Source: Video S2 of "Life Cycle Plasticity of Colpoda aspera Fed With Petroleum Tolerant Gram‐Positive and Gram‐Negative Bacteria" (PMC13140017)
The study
The authors isolated C. aspera and six bacterial strains (three gram-negative, three gram-positive) from soil contaminated with light crude oil. They added washed cysts to 0.5% LNA medium with one strain at a time and recorded excystation time, generation time, cyst production and the form of the reproductive cysts. Members of this genus typically reproduce asexually inside a reproductive cyst that gives four daughter cells; resting cysts form when food is limited.

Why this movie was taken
It shows reproductive cysts of C. aspera given only Microbacterium sp. (gram-positive) as food. A companion video shows a reproductive cyst for comparison. Transmitted light, phase-contrast microscope, no fluorescent marker; the paper gives 40× for its cyst observations. Single panel. The numbered ruler across the field is a scale whose unit length is not stated. No clock is printed, and the frame interval and real duration are not given.

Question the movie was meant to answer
How do the reproductive cysts look and divide when the ciliate is fed this bacterium alone?

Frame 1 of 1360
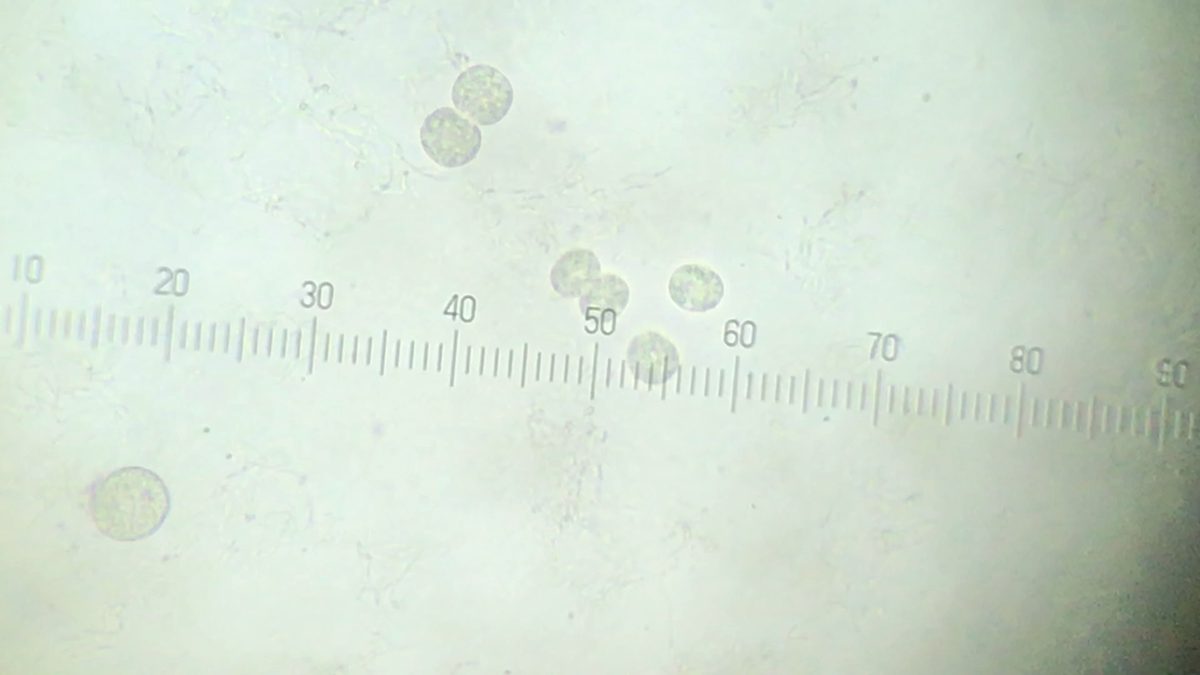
Colpoda aspera is a soil ciliate that normally swims and sweeps bacteria into its mouth, digesting them in food vacuoles. A well-fed cell typically rounds up, withdraws its feeding apparatus and divides inside a thin-walled reproductive cyst, usually twice, releasing four swimming daughters. Resting cysts are a different response, made when food runs short. Here the only prey is Microbacterium, so the movie probes whether this gram-positive diet supports division and what form it takes.

The ciliates are now rounded and granular, and no elongated swimmer is evident. One large sphere stands alone and is probably an undivided cell. Two smaller spheres touch, each about four-fifths of its diameter and so roughly half its volume, as expected after one division. Another touching pair and two nearby single cells are smaller still, and could be four products of a second division. I see no common wall enclosing either group, which is unexpected for a classic reproductive cyst, although a thin wall could escape this resolution. Separate cells that merely settled together remain possible. Faint wispy material around them is probably bacterial clumps and debris, suggesting that food may remain.

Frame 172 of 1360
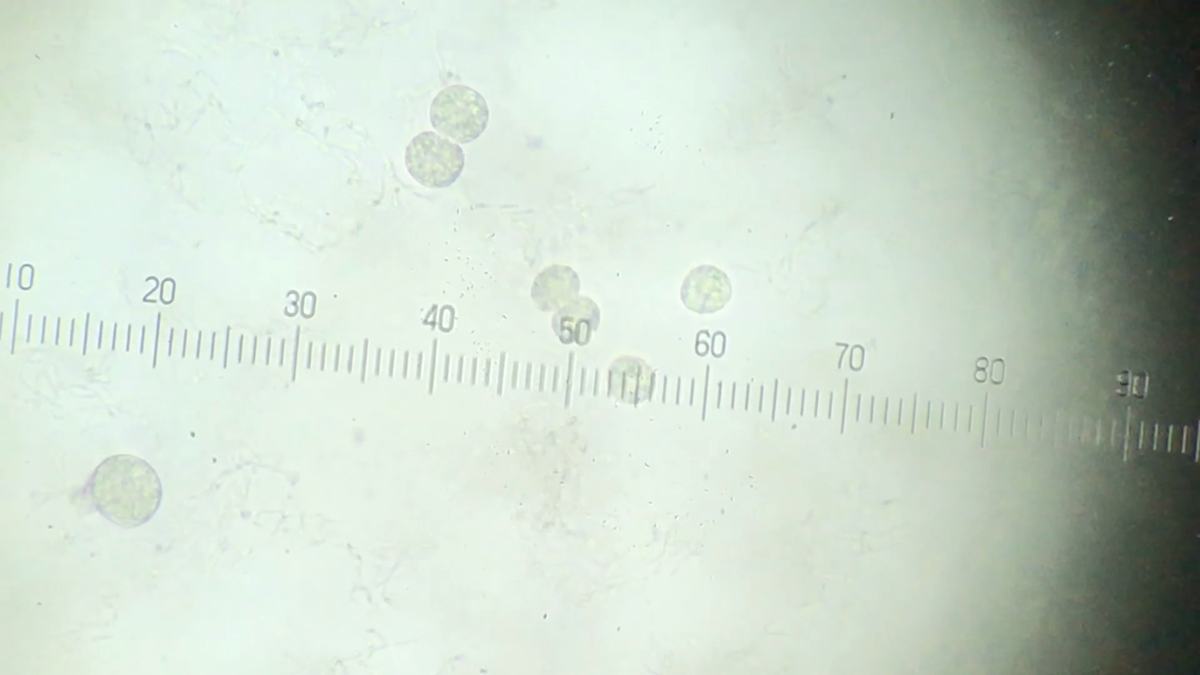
One small cell is turning under what is probably its own ciliary power, while no ciliate divides: both touching pairs remain two cells each and the large sphere shows no furrow. The mobile cell is the single one to the side of the smaller pair. It moves away from that pair by roughly three-quarters of its own diameter. Its outline goes from oval to indented to nearly round, and over roughly the first hundred frames its long axis and dark granules swing round together by about 90°. A bean-shaped Colpoda turning slowly would do this, so it is probably a weakly motile daughter or a cell not yet encysted. The other single cell, little more than a diameter away, shows no comparable turn, which argues against a shared current, although cilia are not resolved.

The smaller pair also swings by roughly 15° without separating, while the larger pair turns much less.

This weakens my earlier reading of four smaller cells as one cyst's products: if they are siblings, no shared wall is holding this one in place. The indentation disappears without giving two cells, which argues against completed fission. The nub on the large cell is probably adhering debris or secreted material, not a budding daughter.

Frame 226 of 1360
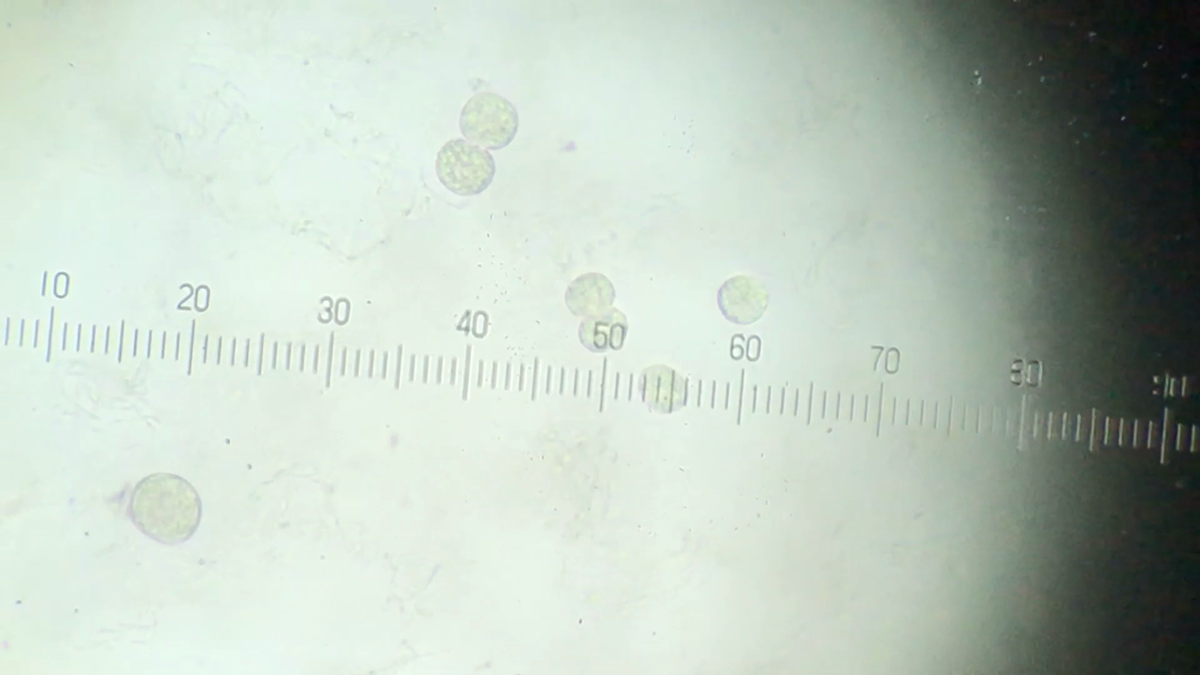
The ciliates stay in the rounded state, with no new furrow, division or release: two touching pairs, two small single cells and the large sphere all persist. The single cell that had moved away now largely holds its position relative to its neighbours and stays nearly round, so its earlier displacement was not the start of sustained swimming.

In the smaller pair, one cell pivots slightly around the other without the two separating. That would fit sister cells still adhering, or weak ciliary turning, but drift in the fluid could do the same. The larger pair keeps its orientation. Coarse granules fill both of its cells, probably food vacuoles or stored reserves; they look crisper mainly because focus changed, so I would not read this as digestion or encystment. Cleavage is either paused or too slow for this interval, whose real duration is unknown.

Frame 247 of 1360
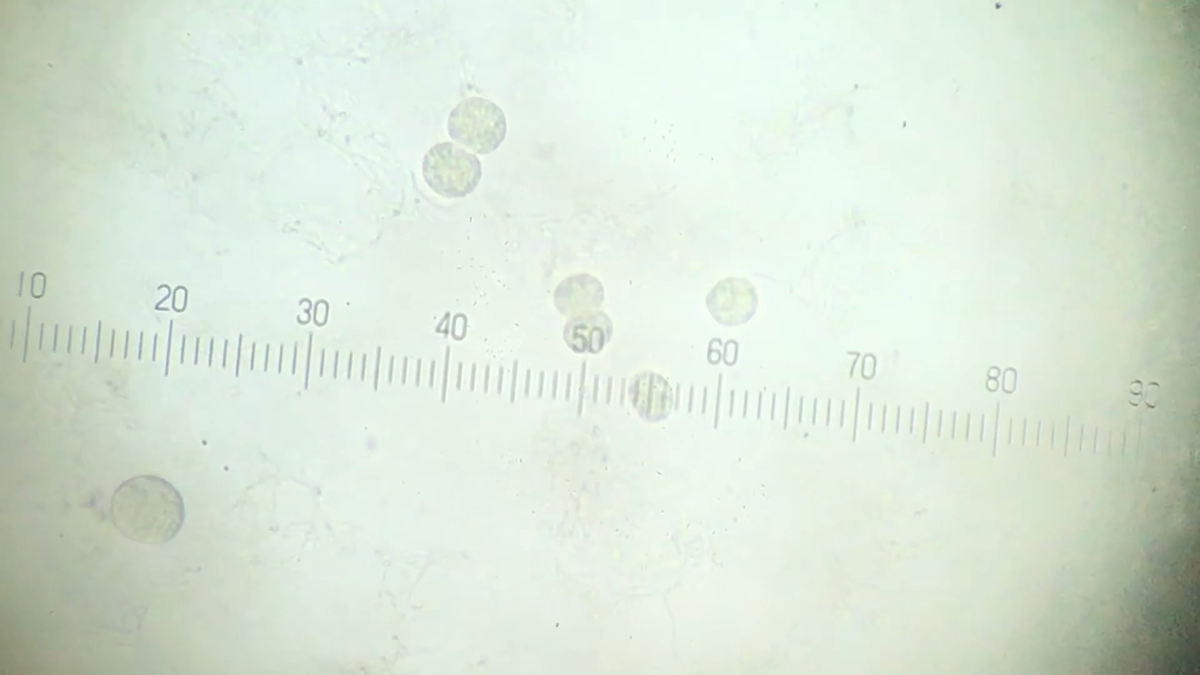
The ciliates stay rounded and undivided: both pairs remain two cells each, the two small cells remain single, and the large sphere shows no furrow. They are not all inert, however. The smaller pair keeps swinging in the same direction as before, by another 8° or so, with its two cells still touching. The small cell that moved earlier shows no renewed excursion. The long axis of the large sphere, which is slightly egg-shaped, also shifts, probably because that cell is turning slowly, though focus and lighting change too.

The larger pair keeps both its contact and its orientation, which suggests that its cells are held together, probably by residual adhesion or a thin secreted layer. A faint pale arc follows part of the lower cell's edge and could be such a layer, but an optical halo would look the same, and it does not clearly enclose both cells. The paler granules in the large sphere accompany the change in illumination and focus, so they do not indicate digestion or loss of reserves. The division state of these Microbacterium-fed cells therefore remains unresolved.

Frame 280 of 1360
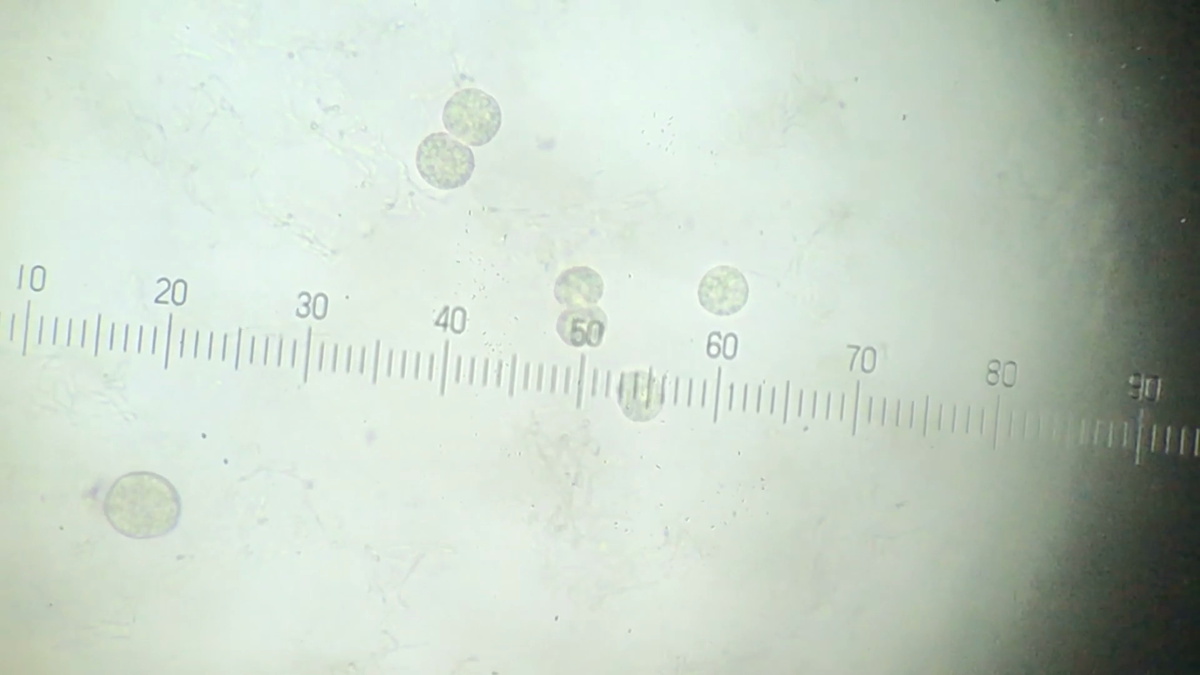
The ciliates remain rounded, with no new furrow, separation or release: both pairs are still two cells, and the large sphere is still undivided. The large cell's oval outline is not new. It is about a tenth longer than wide, as before, and its blunter pole has swung round, so this is probably a slightly egg-shaped cell turning slowly, not one elongating to divide. The sharper dark rim would fit a cell cortex or thin cyst wall, but focus and lighting changed too, so I would not read it as new wall formation.

The smaller pair is more informative. Its two cells' centres lie closer than one cell diameter, and they meet along a broad, fairly straight boundary. Sister cells pressed together after cleavage, or not yet fully separated, would look like this, although one cell lying partly over the other would too. Its axis turns a further 8° or so while contact persists, consistent with adhering sisters turning together. The larger pair keeps its spacing and orientation. Neither group shows a clear shared wall, so cyst form on Microbacterium remains unsettled.

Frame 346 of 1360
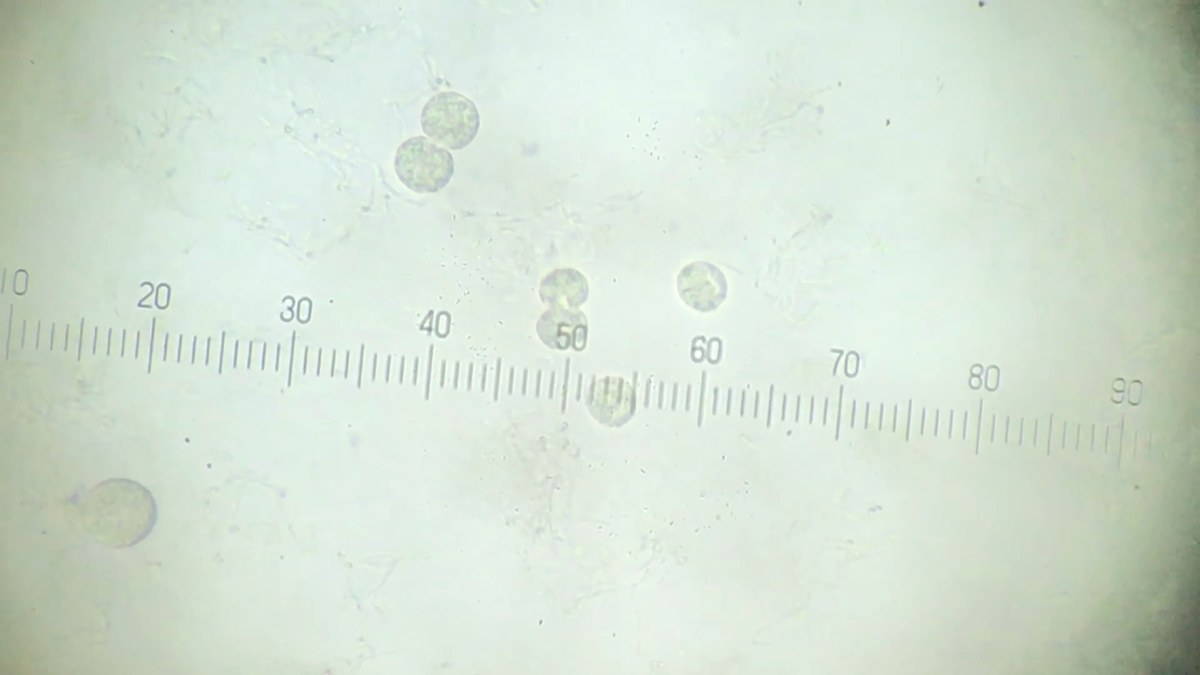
The small cells are turning while the ciliates remain undivided at their earlier stages: both pairs are still two cells and no daughter has been released. The single cell beside the smaller pair turns noticeably, its coarse dark granules moving round within a slightly oval outline, probably by weak ciliary beating. The single cell beyond the smaller pair shifts by about a third of its diameter relative to the others. The smaller pair swings by nearly another 10°, and the granules of its upper cell swing with it, so the two cells turn as one unit instead of one sliding round the other. That favours sisters still joined or adhering.

The large cell looks rounder again while its long axis has tilted further, which fits slow turning of an egg-shaped cell and not elongation for division. Its softer rim and fainter granules go with defocus, not loss of a wall or reserves. The larger pair keeps its orientation, which still favours adhesion, and no shared wall is resolved.

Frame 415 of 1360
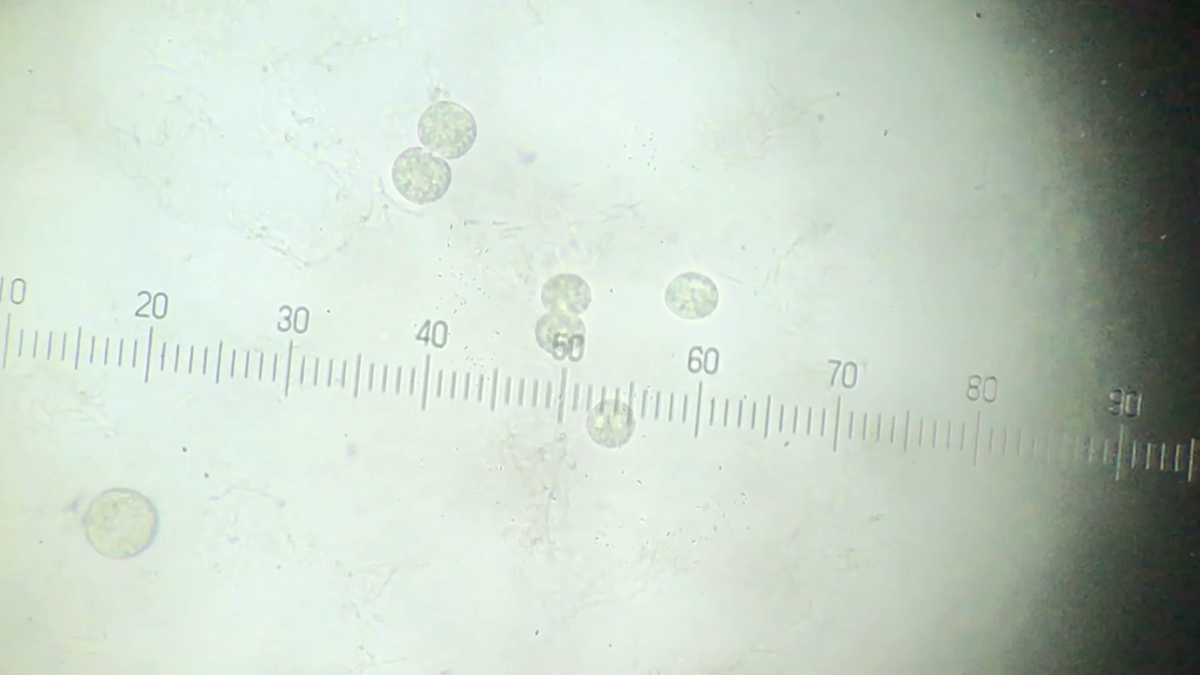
The two small single cells are probably alive and weakly motile while division stays paused, since they move independently of the others. The one beyond the smaller pair shifts about a third of its diameter farther from that pair. The one beside the pair moves about a fifth of a diameter toward it and turns in place: a pale arc and several dark granules inside it swing round together by about 35°, and its oval outline turns with them. The larger pair's granules do not turn, and the debris around the cells keeps its place. These differing movements argue against simple bulk flow and strengthen the earlier reading of slow turning by ciliary beating. Local currents could still contribute, because no cilia are resolved.

The smaller pair keeps its broad contact and pivots slightly as a unit, which favours adhering sisters or cells still joined, though overlap in depth remains possible. The large sphere stays unfurrowed; its crisper granules reflect focus. No third or fourth cell appears within either pair, and no shared wall is evident.

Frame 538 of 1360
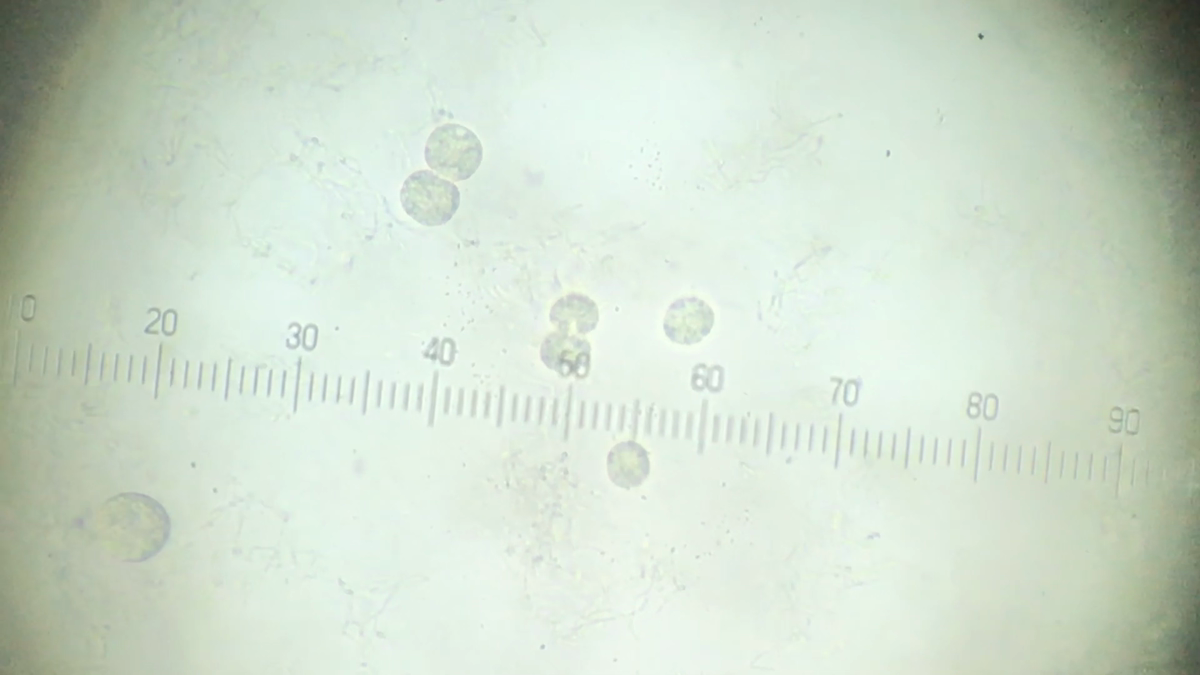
The larger pair remains paused in the rounded state, while the small single cell beyond the smaller pair keeps creeping away. It gains about half its diameter through gradual, same-direction displacement, ending nearly round with no furrow. The single cell beside the smaller pair moves about a quarter of a diameter toward it and goes on turning, its granules and slightly oval outline swinging the same way as before by a few tens of degrees. The debris around them stays where it was, but much of it is probably stuck to the slide, so it cannot rule out a current. Slow creep alone would fit local drift; continued turning in one cell and not in the larger pair fits weak ciliary beating better.

The smaller pair stays in contact, with a bright notch now more evident between its cells. Partial separation of sisters could produce it, but their centres have not moved apart, so a focus-dependent halo or overlap is more likely. A small clear spot near the edge of the larger pair's upper cell could be a contractile vacuole, though no filling or emptying is established. The large sphere's faded side follows the lighting. Further cleavage and a shared cyst wall remain undetected.

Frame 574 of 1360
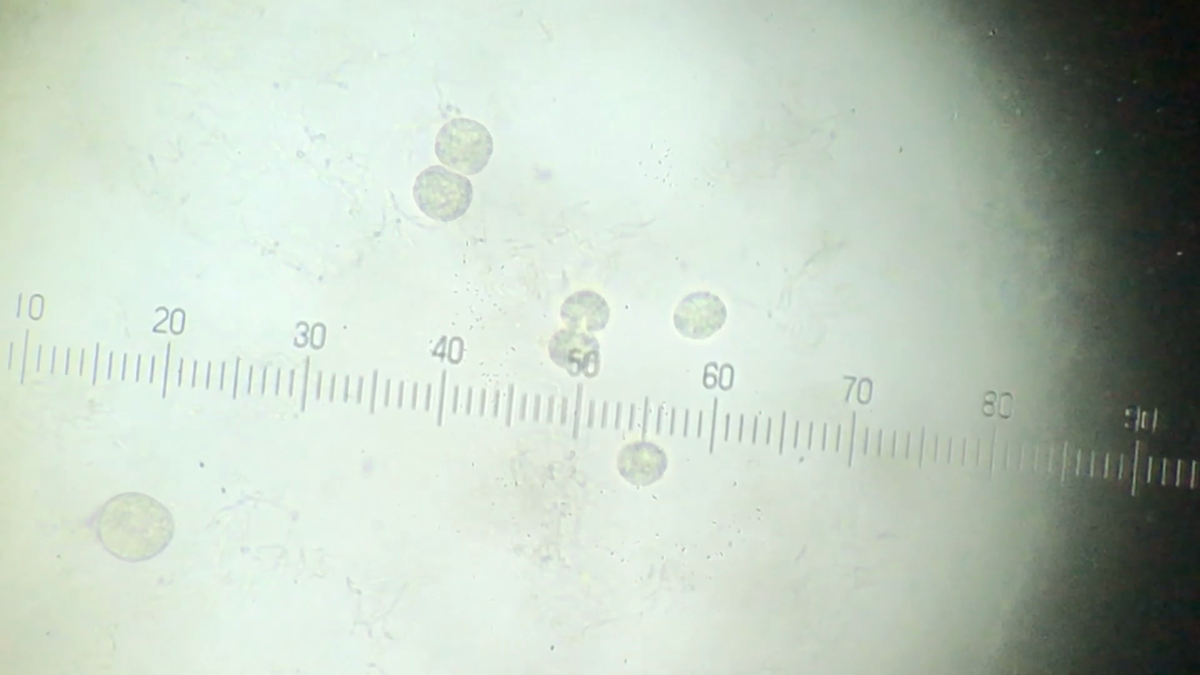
The ciliates stay in the rounded state without further division. Both pairs remain two cells, the large sphere has no furrow, and most of the shift is shared by all the cells, so it says little about motility.

The clearest change is in the small single cell beyond the smaller pair. Its outline goes gradually from slightly tall to slightly wide, with a rearranged pattern of granules, while it barely moves relative to the pair. A slightly flattened cell rolling in place would look like this, probably by weak ciliary beating, though passive rolling is possible. It shows no cleavage plane, so I would not read the widening as the start of division. The other single cell is also slightly oval, again without a furrow.

The pairs keep their contact and spacing, which still favours adhering sisters. The large sphere's whole outline is visible again, confirming that its faded side was optical. No enclosing wall is resolved around either group.

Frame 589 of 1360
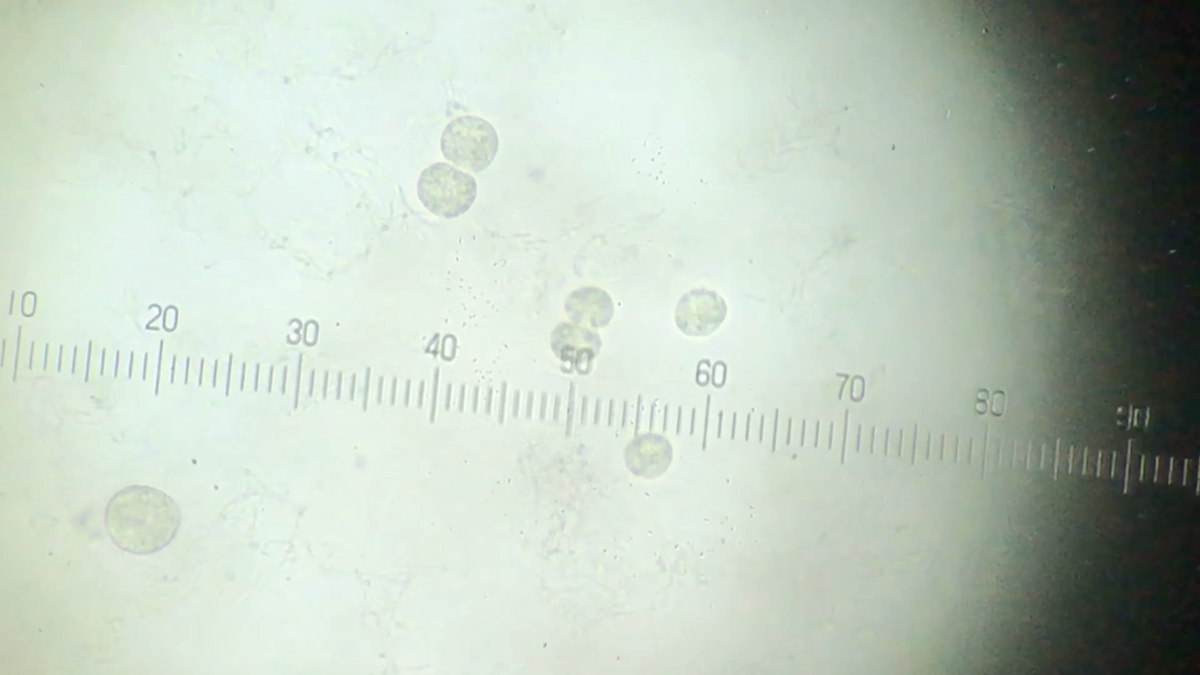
The ciliates remain rounded and undivided beyond their earlier stages: both pairs are still two cells in contact, and neither the single cells nor the large sphere shows a furrow. Nearly all the cells shift together by a small fraction of a diameter, partly in one quick step that coincides with a focus change, so I would not read it as swimming.

The large sphere gives the one useful clue. The faint nub at its side now appears as a separate patch with a gap between it and a smooth, round cell edge. A cytoplasmic bud should have stayed continuous with the cell, so this supports the earlier reading of debris or loose secreted material, although the focus change may exaggerate the gap.

In the smaller pair, the bright notch persists while the two cells' centres keep their spacing. Sister cells resting against each other would fit, as would overlap, but there is no sign of progressing separation. The shared wall expected of a classic reproductive cyst is still not resolved.

